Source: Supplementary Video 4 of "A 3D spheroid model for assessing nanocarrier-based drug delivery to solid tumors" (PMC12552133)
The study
The authors set up 3D co-cultures of human pancreatic cancer cells and stromal cells in 96-well plates, as a model for testing drugs and nanocarriers. They follow size, shape and growth under different culture conditions.

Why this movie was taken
It is part of the basic description of how the co-cultures form and grow with and without added matrix. BxPC-3 cells (pancreatic cancer, wild-type KRAS) were mixed with hPSC (SV40-immortalized human pancreatic stellate cells), seeded in an ultra-low-attachment round-bottom well in medium with 2.5% Matrigel (mainly laminin and collagen IV), and centrifuged to bring the cells together. The related still figure uses a 5:1 cancer-to-stellate ratio; the ratio in this movie is not stated. No drug or nanocarrier is mentioned. Single-panel greyscale Incucyte time-lapse of one well; no fluorescent marker is described, so the two cell types are not told apart by colour. Printed clock runs from 0 d to 10 d, 82 frames (about 3 h apart if evenly spaced). Scale bar 1 mm; field 4.34 x 3.25 mm.

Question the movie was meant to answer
How do the size, shape and compactness of this co-culture change over time in medium with Matrigel?

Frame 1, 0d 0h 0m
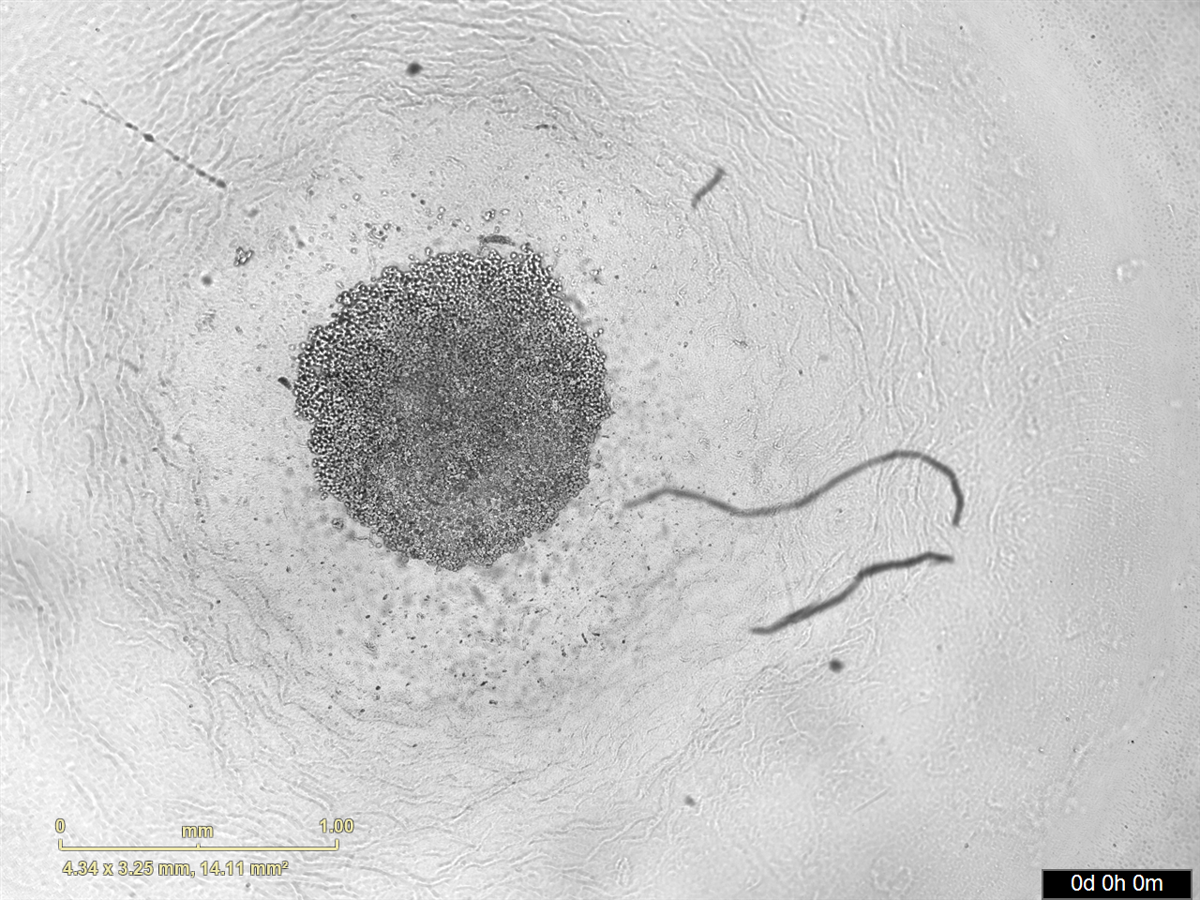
The well holds two partners of a pancreatic tumour: BxPC-3 carcinoma cells, which are epithelial and express E-cadherin [PMC7281339], and pancreatic stellate cells, the contractile fibroblast-like cells that lay down and pull on stroma. The ultra-low-attachment surface denies them a substrate, so they can hold only each other or the dilute laminin and collagen IV of the Matrigel. In other epithelial spheroids, aggregation and compaction depend on E-cadherin, actin and microtubules, with matrix signalling through FAK adding to this in some cell lines, before growth takes over [PMC6361217]. The movie tests how far this mixture compacts, and whether it then grows, over ten days.

At the start the cells are a centrifuged pile rather than a tissue. They cover a roughly round patch about 1.1 mm across, and individual rounded cells are still resolved, especially at the rim, where the outline is scalloped by single cells instead of being smoothed by surface tension. The darker middle probably reflects more cell layers at the well bottom, not a dead core. A few stray cells and small clumps lie outside the patch, not yet recruited; finer specks may be debris or matrix, and the long strands are probably fibres. The two cell types cannot be distinguished here.

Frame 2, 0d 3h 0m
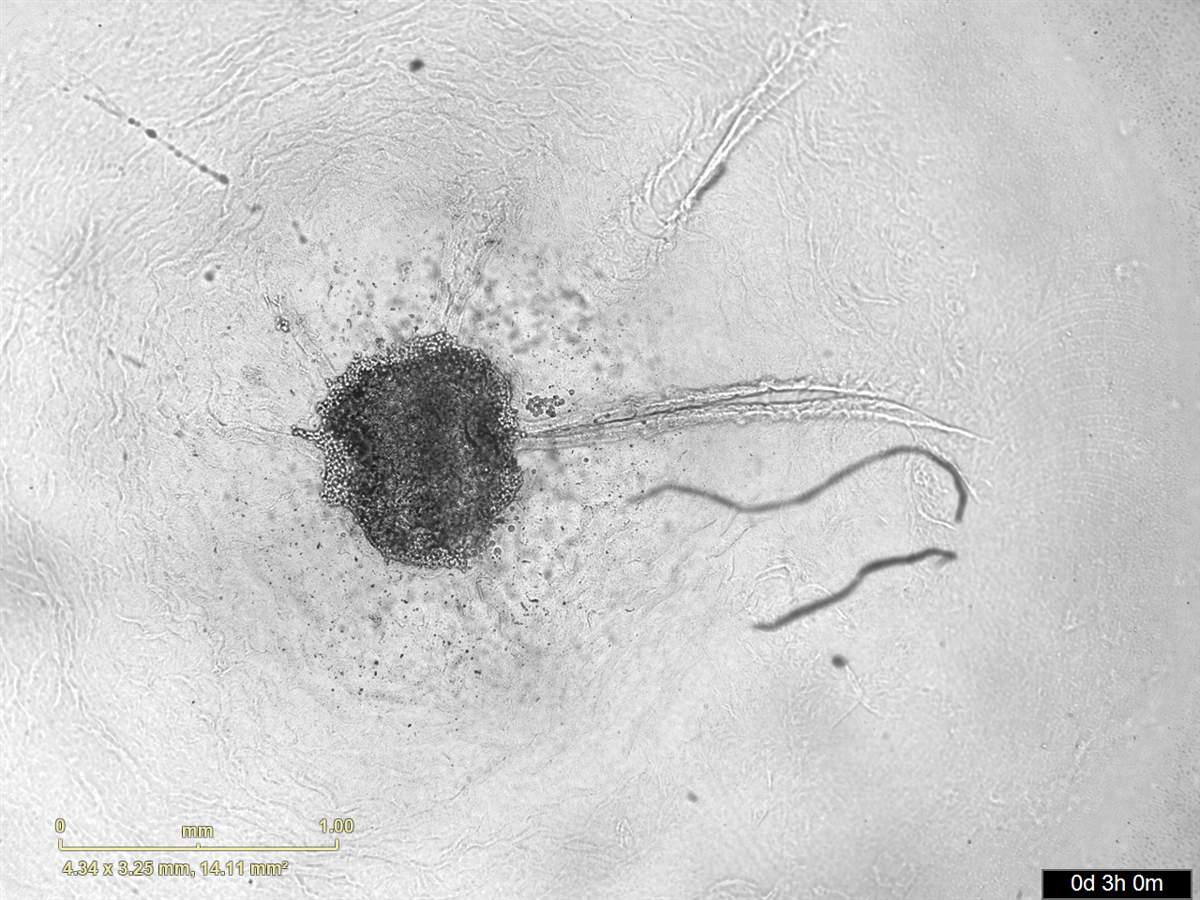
The cells have begun pulling themselves into a cohesive mass and are apparently hauling on the matrix as they do so. In three hours the aggregate shrinks from about 1.1 mm to roughly 0.75 by 0.85 mm, about half its projected area, and its body darkens, as expected if the same cells pile into a thicker, denser body. Actomyosin tension acting through new cell–cell and integrin–matrix contacts is the likely engine, with stellate cells probably contributing most.

New pleated strands converge on the rim, the longest running over 1.5 mm, and the rim is drawn into points, including a short row of cells, where some of them attach. These are probably folds of a thin Matrigel layer under traction, although gel setting or settling could contribute. The pull is uneven: the upper and right margins retract most, while the lower edge barely moves. Loose rounded cells still fringe the dense body, and a small clump remains outside, so compaction is incomplete.

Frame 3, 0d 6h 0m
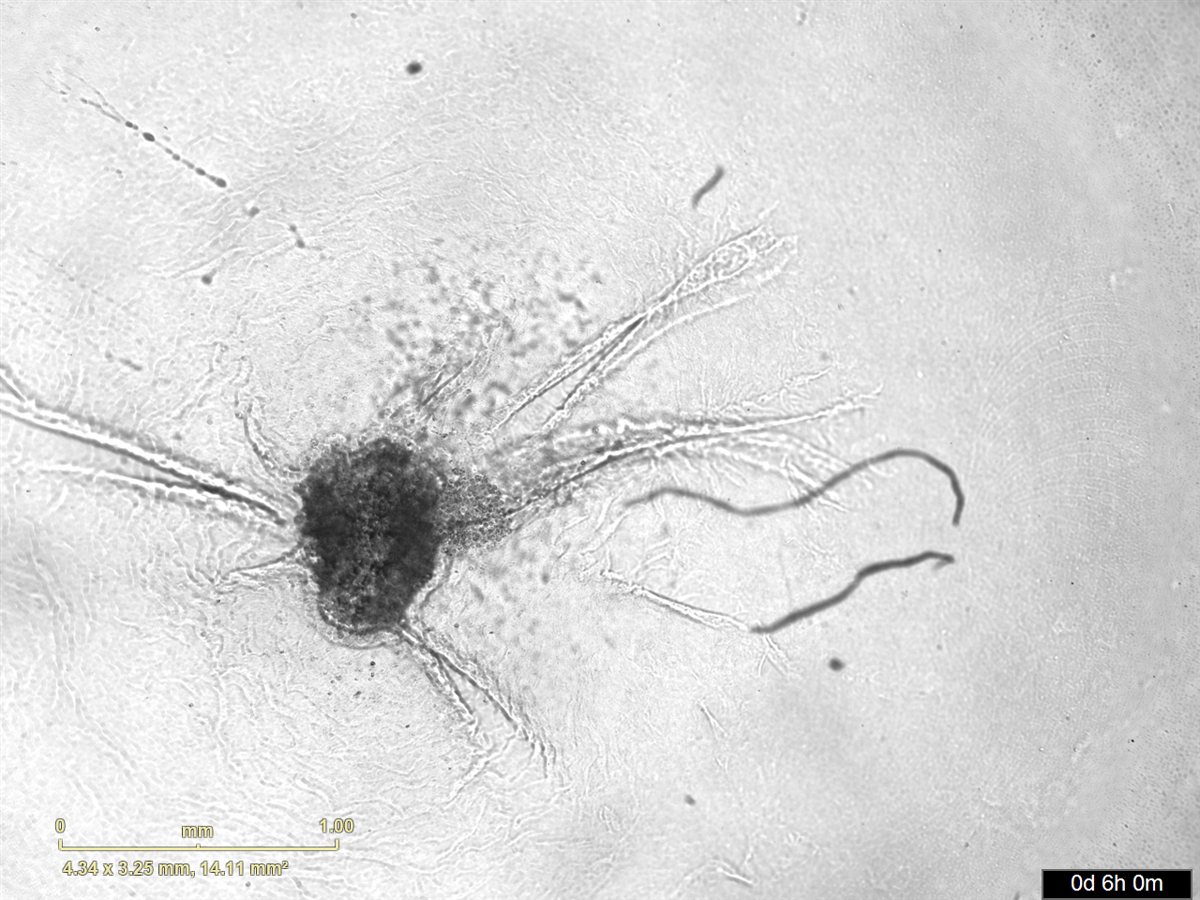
The aggregate is still contracting, but it is now also being dragged across the well by unbalanced tension in the matrix. Its dense body narrows to about 0.53 by 0.72 mm, and its centre shifts roughly 0.35 mm down and to the left, while the loose fibres nearby stay put, so this is not stage drift.

Thick new pleats run from the left flank past the field edge, others splay from the lower right, and the upper-right pleat has been drawn toward the cells. This inward movement strengthens the case for cell traction on a connected Matrigel layer. The net shift probably reflects firmer anchorage on the left, or slippage on the right; sliding down the curved well could add to it.

On the right, where the long strand attaches, a thinner lobe of still-rounded cells trails behind the body. These are probably rim cells, perhaps with the nearby clump, held back by matrix and less tightly joined. Elsewhere fewer single cells stand out along the rim, consistent with tightening cell–cell contacts.

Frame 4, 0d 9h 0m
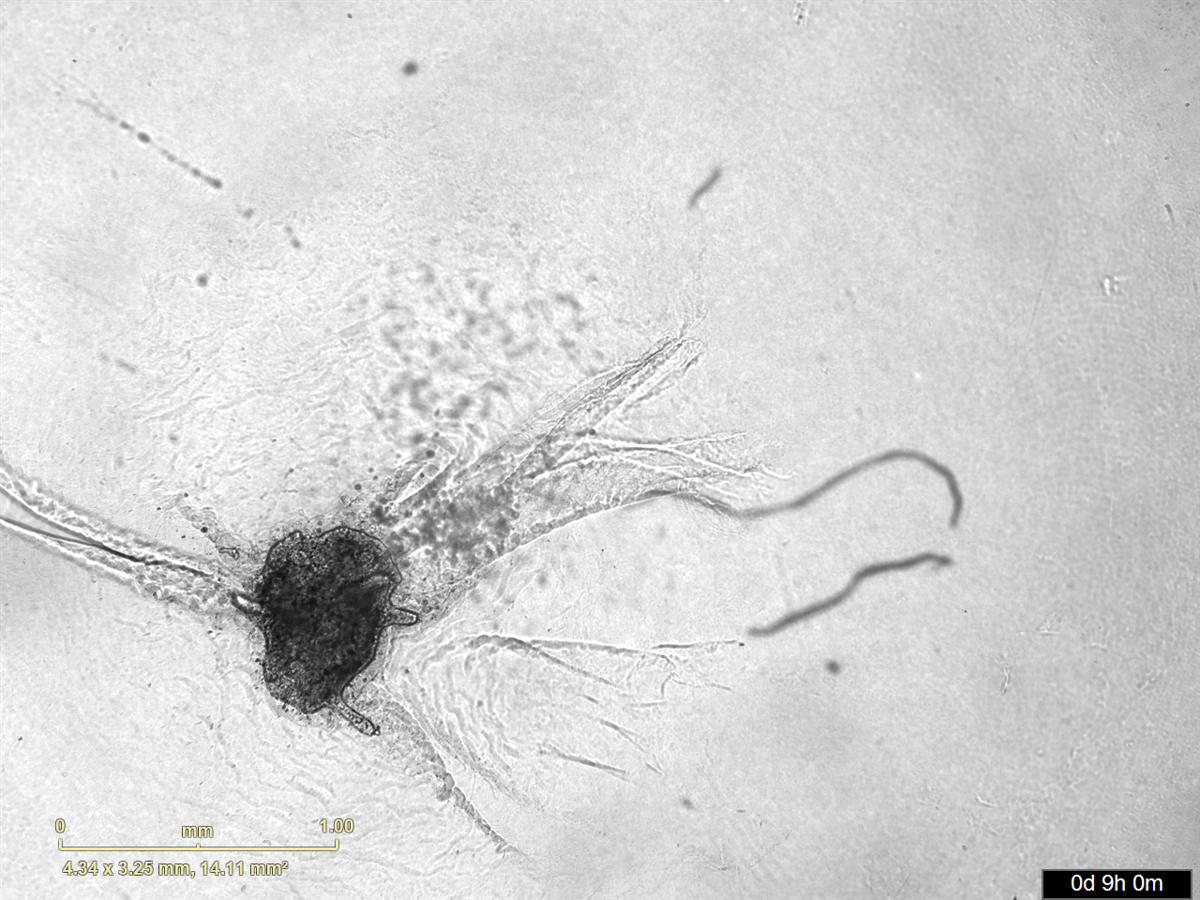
The aggregate's rapid shrinkage is slowing while its surface begins to behave like a tissue boundary. The dense body measures about 0.50 by 0.67 mm, only slightly smaller than before, but single-cell scallops have given way to a darker, more continuous margin. Tightening cadherin junctions and cortical actomyosin tension would do this, although sharper focus contributes.

Blunt projections, roughly 0.1–0.15 mm long, now extend from the left, right and lower-right flanks. Those on the left and lower right line up with matrix strands, so they are probably cells drawn out along taut matrix rather than free invasion.

The body moves another 0.35 mm, mainly downward, and the far ends of the right-hand pleats follow by about 0.45 mm while the loose fibres stay put. This favours a matrix sheet slipping on the right; the left pleats shift too, so that anchorage is not rigid. The trailing lobe is no longer distinct: blurred round cells near its former site may be left-behind members, but some could have been absorbed.

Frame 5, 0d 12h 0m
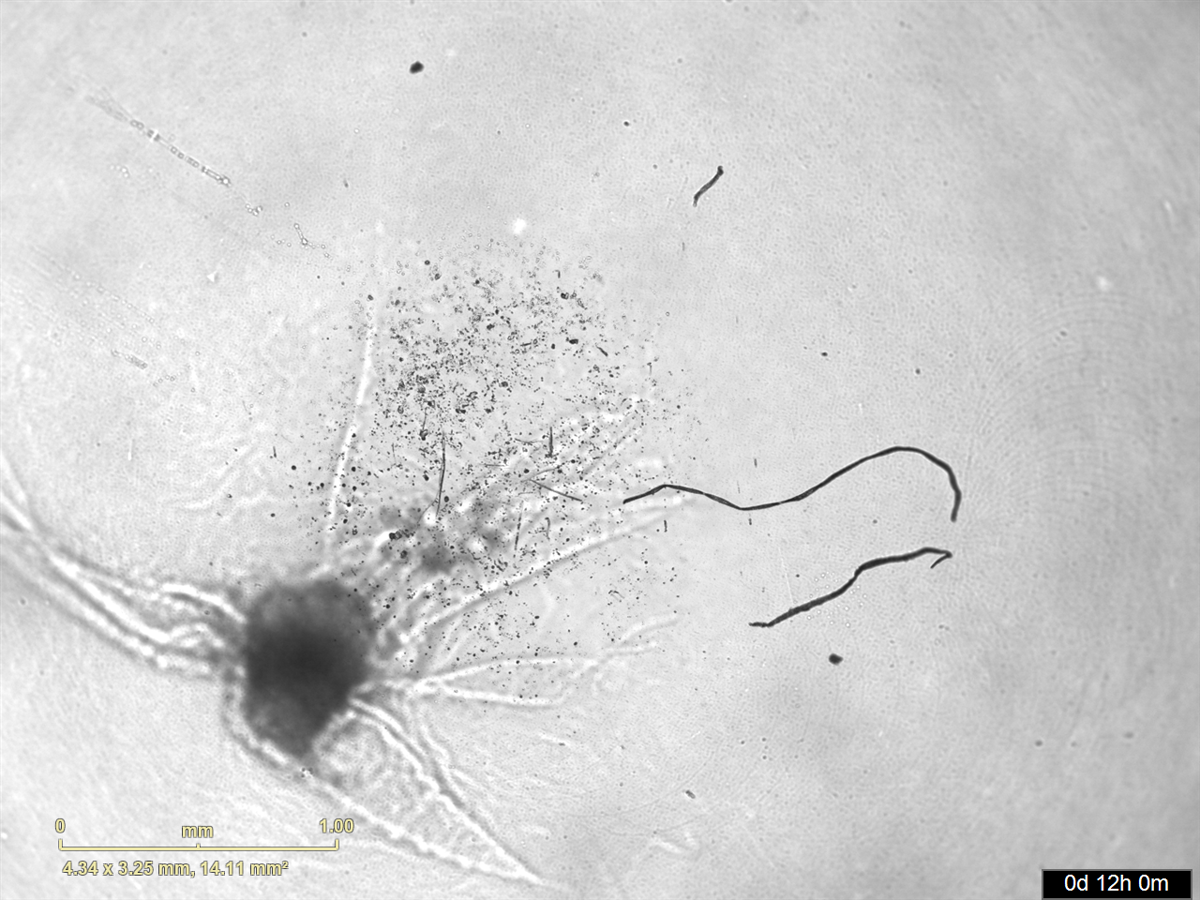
The aggregate is still being hauled through the matrix, but more slowly, and compaction is approaching a plateau. Its centre shifts about 0.2 mm down and left, less than two-thirds of the previous step, while the dense body measures roughly 0.46 by 0.65 mm, a change too small to trust with its edge defocused. The right-hand pleats are drawn in by about 0.3 mm. In contrast, the lower-right pleats converge on a far end that barely moves, and a new pleat runs from it beneath the aggregate, suggesting that cell traction now works against a firmer anchor there.

Focus has moved to the plane of the fibres and specks, so the aggregate and its pleats lie at another height, probably above the well floor, suspended in matrix or partway up the curved wall. That would argue against simple downhill sliding. The specks, mostly smaller than intact cells, roughly mark the starting site and are probably debris or dead cells, so much of what I earlier read as left-behind round cells was likely this residue defocused.

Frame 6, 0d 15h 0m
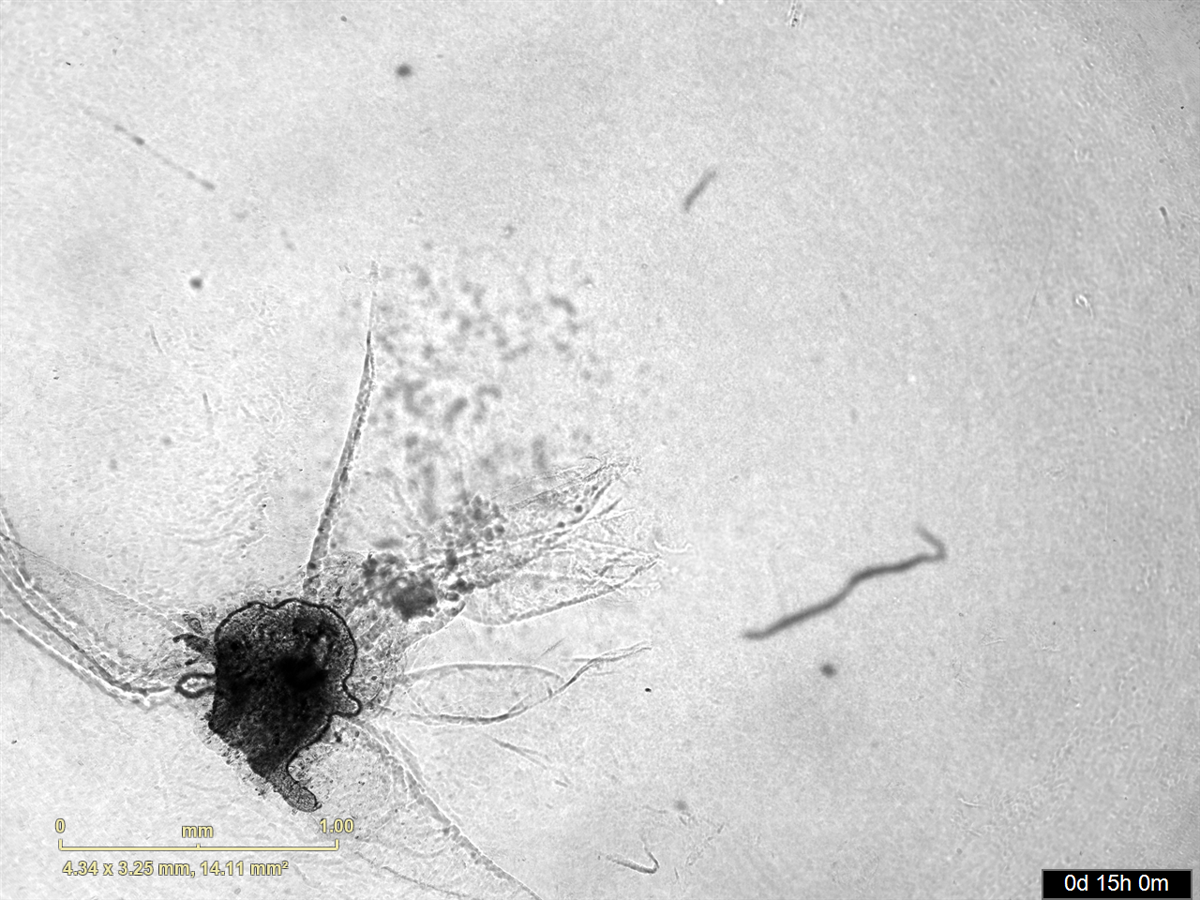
The aggregate has nearly stopped compacting and is now an irregular, tethered microtissue rather than a sphere. With focus now on it, the dense body measures about 0.5 by 0.6 mm, within error of the last frame. A smooth, continuous contour runs along the upper and right margins, consistent with tight cell–cell adhesion and cortical tension. The left and lower flanks stay ragged. A rounded tongue about 0.2 mm long extends below, and the left pleats end in a small closed loop at the rim, so matrix pull probably still opposes rounding.

Translation slows to under 0.1 mm after allowing for small image drift, yet the right-hand pleat ends are drawn in by about 0.2 mm, so traction on the matrix persists.

I was too quick to discount left-behind cells: a clump about 0.15 mm wide and strings of rounded cells lie among the upper-right pleats, moving inward with them, so they are probably carried by the matrix. The debris is blurred now, supporting different heights.

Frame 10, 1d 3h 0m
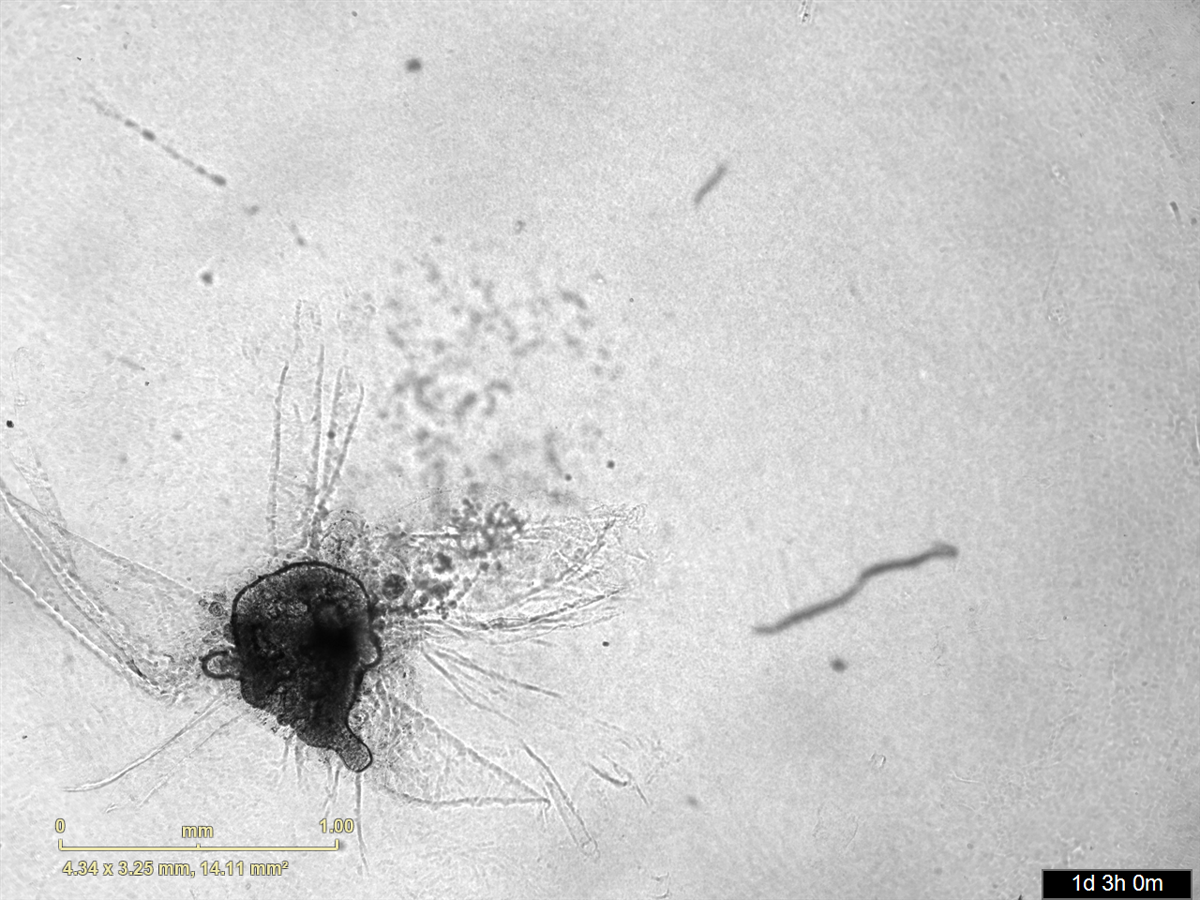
The aggregate has stopped shrinking in outline, yet it keeps pulling, and its tension is now spread more evenly around the rim. The dense body stays near 0.5 by 0.65 mm, but its travel reverses: after a small further move down, it goes back up by roughly 0.2 mm. Short pleats now radiate from its lower flanks, finer ones replace the thick upper strand, and the lower-right pleats and a nearby curled strand are drawn in by about 0.3 mm. The lower-right anchor I called firm has therefore probably yielded, letting the upper and right-hand pull win. Moving upward also argues against settling down the wall.

The upper margin smooths into a dome, consistent with cortical tension, while the lower tongue persists. The left "loop" is more likely a rounded bud of the aggregate than a pleat end, because out of focus it looks like the tongue's tip. The outlying clump has broken into smaller clusters, one rounded and now close to the rim; other cells remain separate. Growth is not yet evident.

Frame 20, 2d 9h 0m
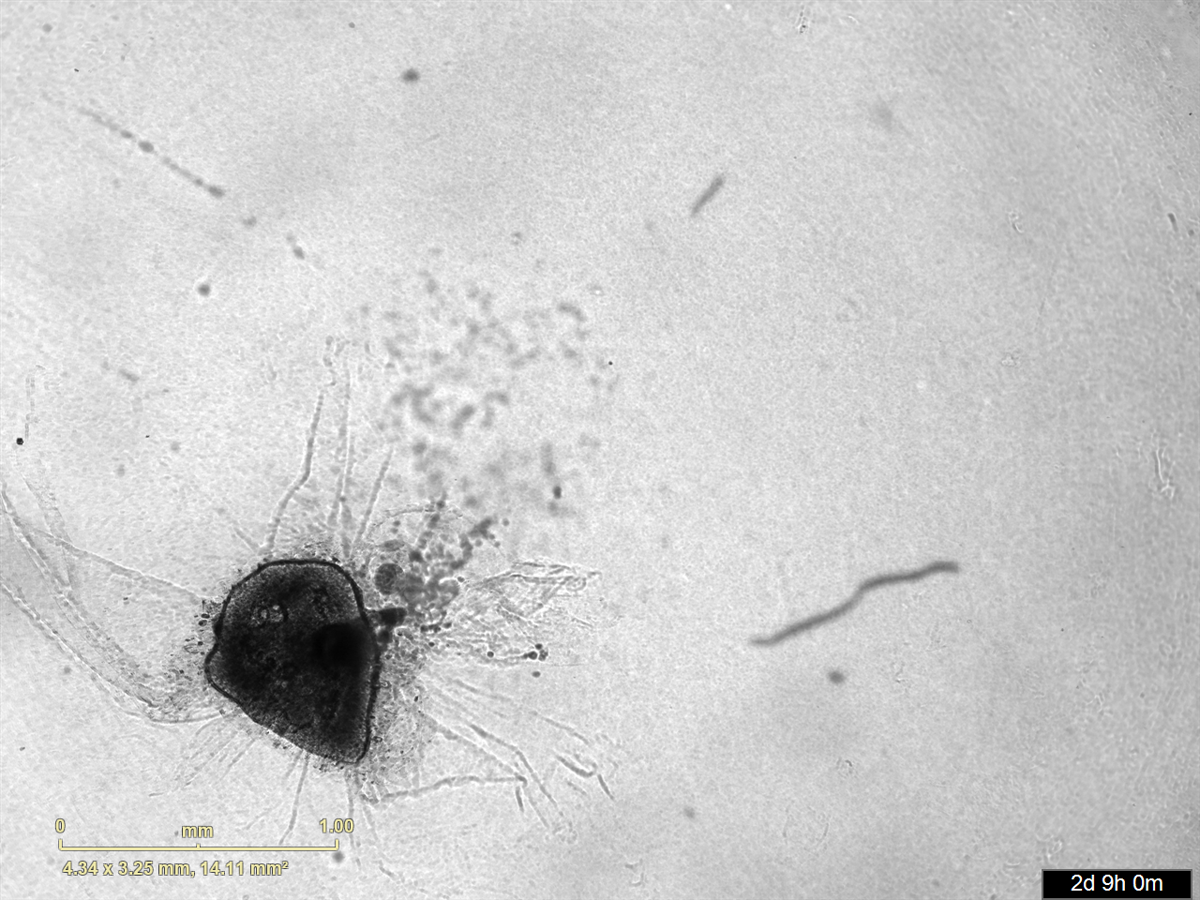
The aggregate is now fusing its own irregularities into one compact tissue, and its outline is enlarging for the first time. The left bud and lower tongue shorten and merge into the body by about 1d 18h, leaving blunt corners, and the ragged lower-left margin becomes a nearly straight, continuous edge. Cell rearrangement under cadherin adhesion and cortical tension would produce this, as in the fusion of other spheroids.

The body reaches roughly 0.63 by 0.73 mm, with perhaps a fifth more projected area. Proliferation is plausible, probably led by BxPC-3, but bud absorption and slight flattening could contribute because thickness is unseen.

The aggregate barely travels, yet pleat ends on the right and lower right move in by about 0.1–0.2 mm, so weaker traction persists. Outlying cells gather closer, and a dark clump now abuts the right rim, perhaps being recruited; the rounded cluster stays separate. Fine granules fringing the rim are probably shed cells or debris. The rounded wedge shape suggests that tension has not overcome uneven anchorage or internal stiffness.

